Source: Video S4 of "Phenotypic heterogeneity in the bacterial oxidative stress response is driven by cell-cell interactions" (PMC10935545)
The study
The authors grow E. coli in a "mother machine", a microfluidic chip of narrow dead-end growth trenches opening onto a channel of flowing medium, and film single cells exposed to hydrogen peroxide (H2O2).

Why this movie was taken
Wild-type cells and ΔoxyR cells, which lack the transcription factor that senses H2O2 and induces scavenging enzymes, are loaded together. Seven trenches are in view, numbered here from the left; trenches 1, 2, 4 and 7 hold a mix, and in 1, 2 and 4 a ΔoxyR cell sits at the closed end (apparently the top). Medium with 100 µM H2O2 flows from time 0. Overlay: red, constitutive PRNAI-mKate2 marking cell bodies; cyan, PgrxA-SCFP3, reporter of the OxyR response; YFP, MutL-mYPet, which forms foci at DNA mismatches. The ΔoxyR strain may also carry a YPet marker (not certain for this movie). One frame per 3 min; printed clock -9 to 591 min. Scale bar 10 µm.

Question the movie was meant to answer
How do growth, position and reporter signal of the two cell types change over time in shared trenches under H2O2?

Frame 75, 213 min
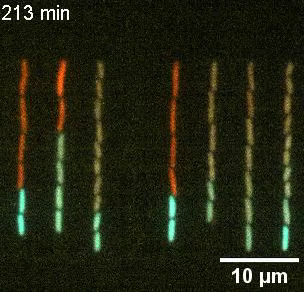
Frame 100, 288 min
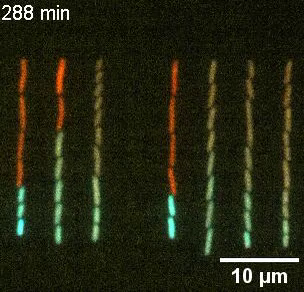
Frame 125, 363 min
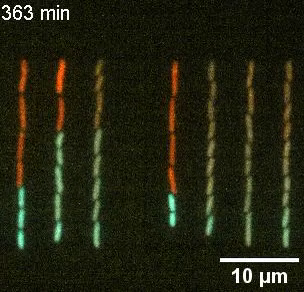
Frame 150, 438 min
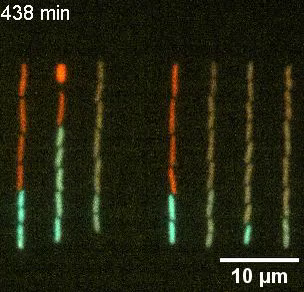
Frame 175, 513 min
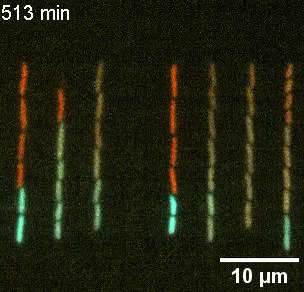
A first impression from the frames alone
OxyR output at the mouth seems to depend on how many wild-type cells lie behind a cell. Seen: after about 160 min the trenches sort into three lasting PgrxA levels. One to four wild-type cells in front of arrested mutants (trenches 1 and 4) stay very bright. Trench 2, with about 4-6 wild-type cells, is intermediate. All-wild-type files (3, 5, 6, 7) are lowest even at the mouth, despite occasional bright cells. A screen made only of outer cells would predict similar signal at the same mouth position. Inference: scavengers deeper in the trench may steepen the peroxide sink and lower exposure for cells in front, so protection would also run outward. The main rival is transit time: mouth cells in full files arrive from a dim reservoir and leave before SCFP3 accumulates, whereas innermost wild-type cells in trenches 1 and 4 remain exposed for generations.

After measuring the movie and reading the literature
Bright mouth cells reflect longer stays, not exposure
Bacteria at the mouth of a trench glow up to twice as brightly when few living neighbours lie behind them, but in the four short files measured they made the stress reporter no faster than mouth cells of full trenches; they most likely look brighter because they stay near the peroxide longer.

Not runnable here: the direct test, a peroxide sensor or altered residence time at fixed exposure. What follows rests on four short and five full files in two movies.

Mouth-proximal wild-type E. coli do settle at different OxyR-reporter levels. Over the last ~5 µm, mean CFP is 148 and 172 in trenches 1 and 4, where a short wild-type file grows ahead of arrested ΔoxyR cells, 107 in trench 2, and 79-86 in the four files that are all wild type by then. Three of three short files exceed four of four full ones; the one short file of Video S5 does too, 185 against 90. Constitutive mKate2 shows no such split (0.91-1.07). The observation is sound.

The inference that cells further in lower the exposure of cells in front is not supported. SCFP3 is stable and lost by growth dilution (Figure S5E), so brightness records where a lineage has been. Mouth cells of full files move outward at about 0.35 µm/min, those of trenches 1 and 4 at about 0.06. Corrected for movement and dilution, synthesis at the same position was above full files beyond error in none of four short files: 0.84, 1.02, 0.95, and 0.85 in Video S5. Assuming one growth rate for all files changes little (0.84, 0.94, 0.92). The method sees the 5-7-fold fall toward the closed end and recovers 1.3-fold and 2-fold differences in simulated files.

A forward calculation with synthesis set by distance from the mouth alone, and nothing fitted to the short files, predicts most of the excess: 154-169, 161-175 and 106-126 for trenches 1, 4 and 2 against observed 135-149, 157-183 and 98-115.

Several measurements do not fit perfectly. Trench 1 and Video S5 fall below full files, one Video S5 window to 0.67, and the forward calculation overshoots them by ~15% and up to ~28%; the overshoot grows if growth falls toward the mouth, as Figure 1C shows. These oppose outward protection but show that equality is approximate. In favour of it, trench 4's innermost window is 1.31, but trench 1 (0.83) and Video S5 (1.00) disagree, and trench 4's mKate2 synthesis is also high (1.17). Short files exceeded the full range in 2 of 12 file-epochs and fell below in 4. Effects under about 20% are not excluded.

The paper plots the outermost cell against cell number (Figure 4A): curves rise together, then the one-cell trench sits modestly higher, which carry-over would produce (inference). It treats movement as shaping CFP (Figure 6). What is left is an unreported but ordinary consequence of a stable reporter in a moving file, and a caution (inference) that CFP calibrated to peroxide (Figure S3E-G) depends on path.

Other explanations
Outward protection by scavengers behind (first reader): needs higher synthesis in short files. Found in 0 of 4 files overall; in 1 of 3 innermost windows (T4 1.31; T1 0.83, Video S5 1.00), and T4's excess is partly matched by its mKate2 synthesis, 1.17. <4% as main cause; about 15% as a weak extra below ~20%.
Slower growth, less dilution: growth equal within error; halved growth overshoots about twofold. <5%.
Saturation, display, focus or bleed: little clipping, mKate2 equal. <3%.
Different peroxide delivery between trenches: synthesis not higher. <3%.

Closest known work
Nearest: PMC10935545 (source, opened). Same system; it has outermost response versus cell number (4A), accumulation during movement (6A-E) and dilution of stable SCFP3 (S5E). Left as new: only that mouth cells ahead of arrested mutants look 1.3-2.1-fold brighter without faster synthesis.
PMC3847955 (opened): concentration times growth rate gives synthesis rate for stable proteins; same principle, no movement.
PMC2948011 (growth-driven gradient without diffusion; listing only). PMC7213980 (E. coli catalases protect C. elegans; listing only). Searches in checks gave nothing closer.

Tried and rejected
Early induction of outermost cells (0-60 min) as a dilution-free test: positions differ and end cells leave; no clean comparison. Automatic division calling in full files gave false splits (18-29 min), so it does not confirm growth there; the innermost cells of T1 and T4 gave 39 and 44 min, T2 35 min with likely false splits. Video S3 not quantified.

